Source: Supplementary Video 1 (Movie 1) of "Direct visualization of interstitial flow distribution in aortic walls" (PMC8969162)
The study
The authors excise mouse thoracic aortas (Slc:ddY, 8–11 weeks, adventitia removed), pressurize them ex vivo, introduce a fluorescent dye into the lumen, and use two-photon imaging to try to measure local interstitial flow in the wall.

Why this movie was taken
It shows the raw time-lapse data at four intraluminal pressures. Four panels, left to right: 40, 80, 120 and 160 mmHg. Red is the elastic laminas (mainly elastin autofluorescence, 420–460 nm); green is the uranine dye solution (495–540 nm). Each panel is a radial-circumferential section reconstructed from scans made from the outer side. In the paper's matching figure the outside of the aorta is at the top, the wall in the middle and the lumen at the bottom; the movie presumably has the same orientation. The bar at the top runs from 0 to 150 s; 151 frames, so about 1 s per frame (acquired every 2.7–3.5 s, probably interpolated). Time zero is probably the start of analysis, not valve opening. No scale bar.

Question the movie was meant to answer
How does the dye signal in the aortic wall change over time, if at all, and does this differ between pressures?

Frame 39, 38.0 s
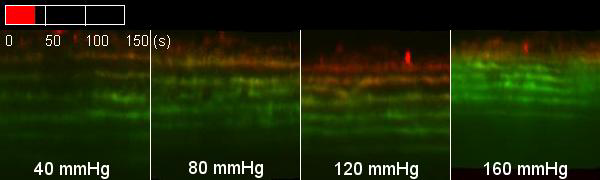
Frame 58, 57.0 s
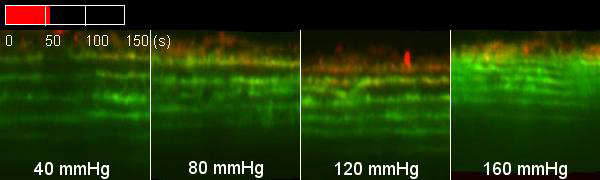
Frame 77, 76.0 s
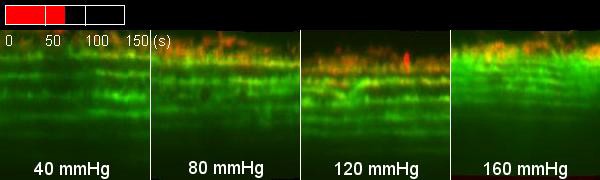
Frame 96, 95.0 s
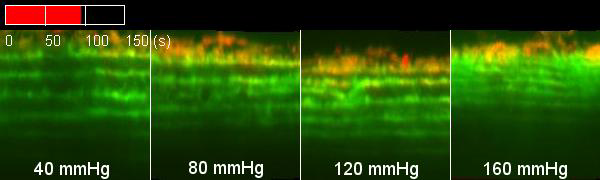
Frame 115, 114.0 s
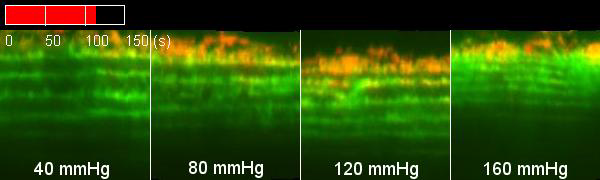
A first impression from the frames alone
Outer tissue gains elastin-channel signal, roughly in the order that dye arrives there. In the frames, sparse outer tissue becomes a thicker, nearly continuous layer that is strong in both channels. The gain is apparent by about 42 s at 160 mmHg, about 50 s at 80 mmHg and about 60-70 s at 120 mmHg, which resembles the order of dye arrival. Meanwhile the laminas lose elastin-channel signal. Uranine emits little at 420-460 nm, and the dye-rich media shows no such gain. Inference: the dye or accompanying solution may change the cells (for example NAD(P)H emission), collagen or loose fibres may move into the section, or a surface-specific optical or display effect may be involved. If the outer cells are reacting within tens of seconds, the tracer may not be inert.

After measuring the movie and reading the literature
Outer aortic tissue brightens, probably from laser photodamage
In three of four panels of one movie (the fourth is partly hidden), the outermost tissue of a pressurised mouse aorta becomes about three to four times brighter in a blue-light channel as a green dye seeps out; the most likely but untested cause is new glow from tissue damaged by the imaging laser.

First, what is missing: there is no dye-free scan, no low-power scan, no spectrum and no second movie. The brightening is seen; its cause is inferred.

The outer surface of the aorta does brighten in the channel meant to show elastin, clearly in 3 of 4 panels. In position-fixed bands red rises 32->130, 50->182 and 50->141 at 80, 120 and 160 mmHg. At 40 mmHg, labels cover most of the layer. The gain fades with depth and turns into a loss in the dye-filled inner wall. By eye, structures faint in frame 1 brighten in place, while the outer edge also rises. Motion could not be tracked reliably.

Ordinary dye crosstalk is unlikely but not excluded. In the one clean bath region, 54 counts of green come with 6 of red; two other boxes, which overlap loose tissue, gave far higher ratios. Red lags green by about 20 s. It keeps rising where green is flat at 80 and 120 mmHg, but falls at 160. The claimed order across pressures did not hold: red onsets were 41, 54 and 47 s.

The likeliest cause is the laser, about 68%. One line was rescanned every 2.7-3.5 s at 800 nm from the outer side, where the gain is largest. The paper mentions laser destruction of the adventitial side in 160 mmHg data and ablation at 5 mmHg, though no ablation is evident in this movie by 150 s. Galli et al. showed that rising endogenous two-photon fluorescence marks photodamage and that mouse aorta was the most sensitive tissue, in adventitia and intima but not muscular media. They used more scans and picosecond pulses, and here one or two outer laminas brighten too, so the match is good but not exact. Their effect occurred in dead sections, so living cells are not required.

The dye's part is open. Outer red is nearly flat early and then steepens 6-24 fold, and in outer rows earlier dye tends to mean earlier brightening. In several deeper rows the relation reverses, and at 120 mmHg red climbs while local green is still low. Elapsed laser dose and dye rise together, so this movie cannot separate them.

The first reader was right about the gain and right to list a surface effect; the pressure order and 'cells reacting' are not supported. If photodamage is right, the unanalysed channel may warn of damage before visible ablation (inference). The decisive test is the same scans at the same power without dye, and with dye but few scans.

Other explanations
1. Dye-sensitised photodamage (a subtype of the best reading), about 33%. For: red slope steepens 6-24 fold as dye arrives; same-row blocks with earlier dye gain red earlier in the outer rows (rho 0.41-0.78 in 5 of 7 rows at 80; 0.32-0.68 in the first 5 of 10 at 120; 0.10-0.90 in 6 of 6 at 160). Against: rho is -0.49 and -0.53 in the 2 deepest rows at 80 and -0.56 to 0.25 in the 5 deeper rows at 120; pooled onset rho 0.16, -0.14, 0.52; red rises at 120 mmHg with little local dye. A threshold in scan number gives the same curve.
2. Crosstalk or altered spectrum of bound dye, about 10%. For: bath ratios 0.40 and 0.75 in the two boxes I judge unclean; reabsorption could hide blue leakage at depth; G squared fits red well (R2 0.92-0.94). Against: clean bath 0.11; red lags green; outermost rows gain most per dye.
3. Metabolic NAD(P)H rise in outer cells, about 8%. For: right emission band. Against: 3-4 fold gain that includes the outermost laminas; aorta used up to 24 h after excision. Not directly excluded.
4. Tissue swelling or moving into the plane, about 8% as main cause. For: outer edge rises at 80 and 120 mmHg; filaments appear at 160. Against: structures brighten in place; a lamina at y about 80 in the 120 mmHg panel gains without leaving its row.
5. Collagen second harmonic: 400 nm at 800 nm excitation, outside 420-460 nm (a check plus established optics). About 2%.
6. Display rescaling or codec colour bleed: opposite-sign changes within a panel. About 2%; raw data were not available.

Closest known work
Nearest: PMC4208781 (Galli 2014; opened, passages). Rising endogenous two-photon fluorescence marks photodamage; cumulative with scans; blue to red; also in dead cryosections; mouse aorta most sensitive (about 100 scans), adventitia and elastin of the intima brighten, muscular media does not. Same: organ, outer layer, slow build-up. Different: picosecond 780 nm, about 52 mW, unlabelled cryosections, no dye or pressure. Left as new: the same pattern, apparently unreported, in a dye-perfused pressurised aorta during a flow measurement, with a rise that follows dye; dye dependence is untested.
PMC10939229 (Wang 2024; opened, passages): in chicken breast new fluorescence grows over frames and precedes bubbles at higher power, not at 9 mW. Different: 1030 nm, three-photon channel, no dye.
PMC6629644 (corneal crosslinking; opened, passages): riboflavin plus UVA, not riboflavin alone, raises stromal autofluorescence. Different: sensitiser, light source, hours.
PMC8969162 (source; opened): laser destruction of the outer side, not the V-channel gain.

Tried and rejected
Model comparison: G squared is the best median fit at 80-160 mmHg (R2 0.92-0.94), but G alone gives 0.83-0.90 and time alone 0.74-0.90, so it does not identify a mechanism. Pooled onset correlations were weak or mixed; same-row correlations are positive in outer rows and negative in several deeper rows. At 40 mmHg only 6 blocks passed (rho -0.72), too few to use. Motion by phase correlation jumped 15-48 pixels in many late frames and was discarded, so motion was not tracked well. Bath boxes at 80 and 160 mmHg were judged to contain tissue; their values are reported above. Searches for fluorescein-sensitised two-photon damage and artery photodamage found no matching dye case; searching was limited to titles and abstracts of open papers.

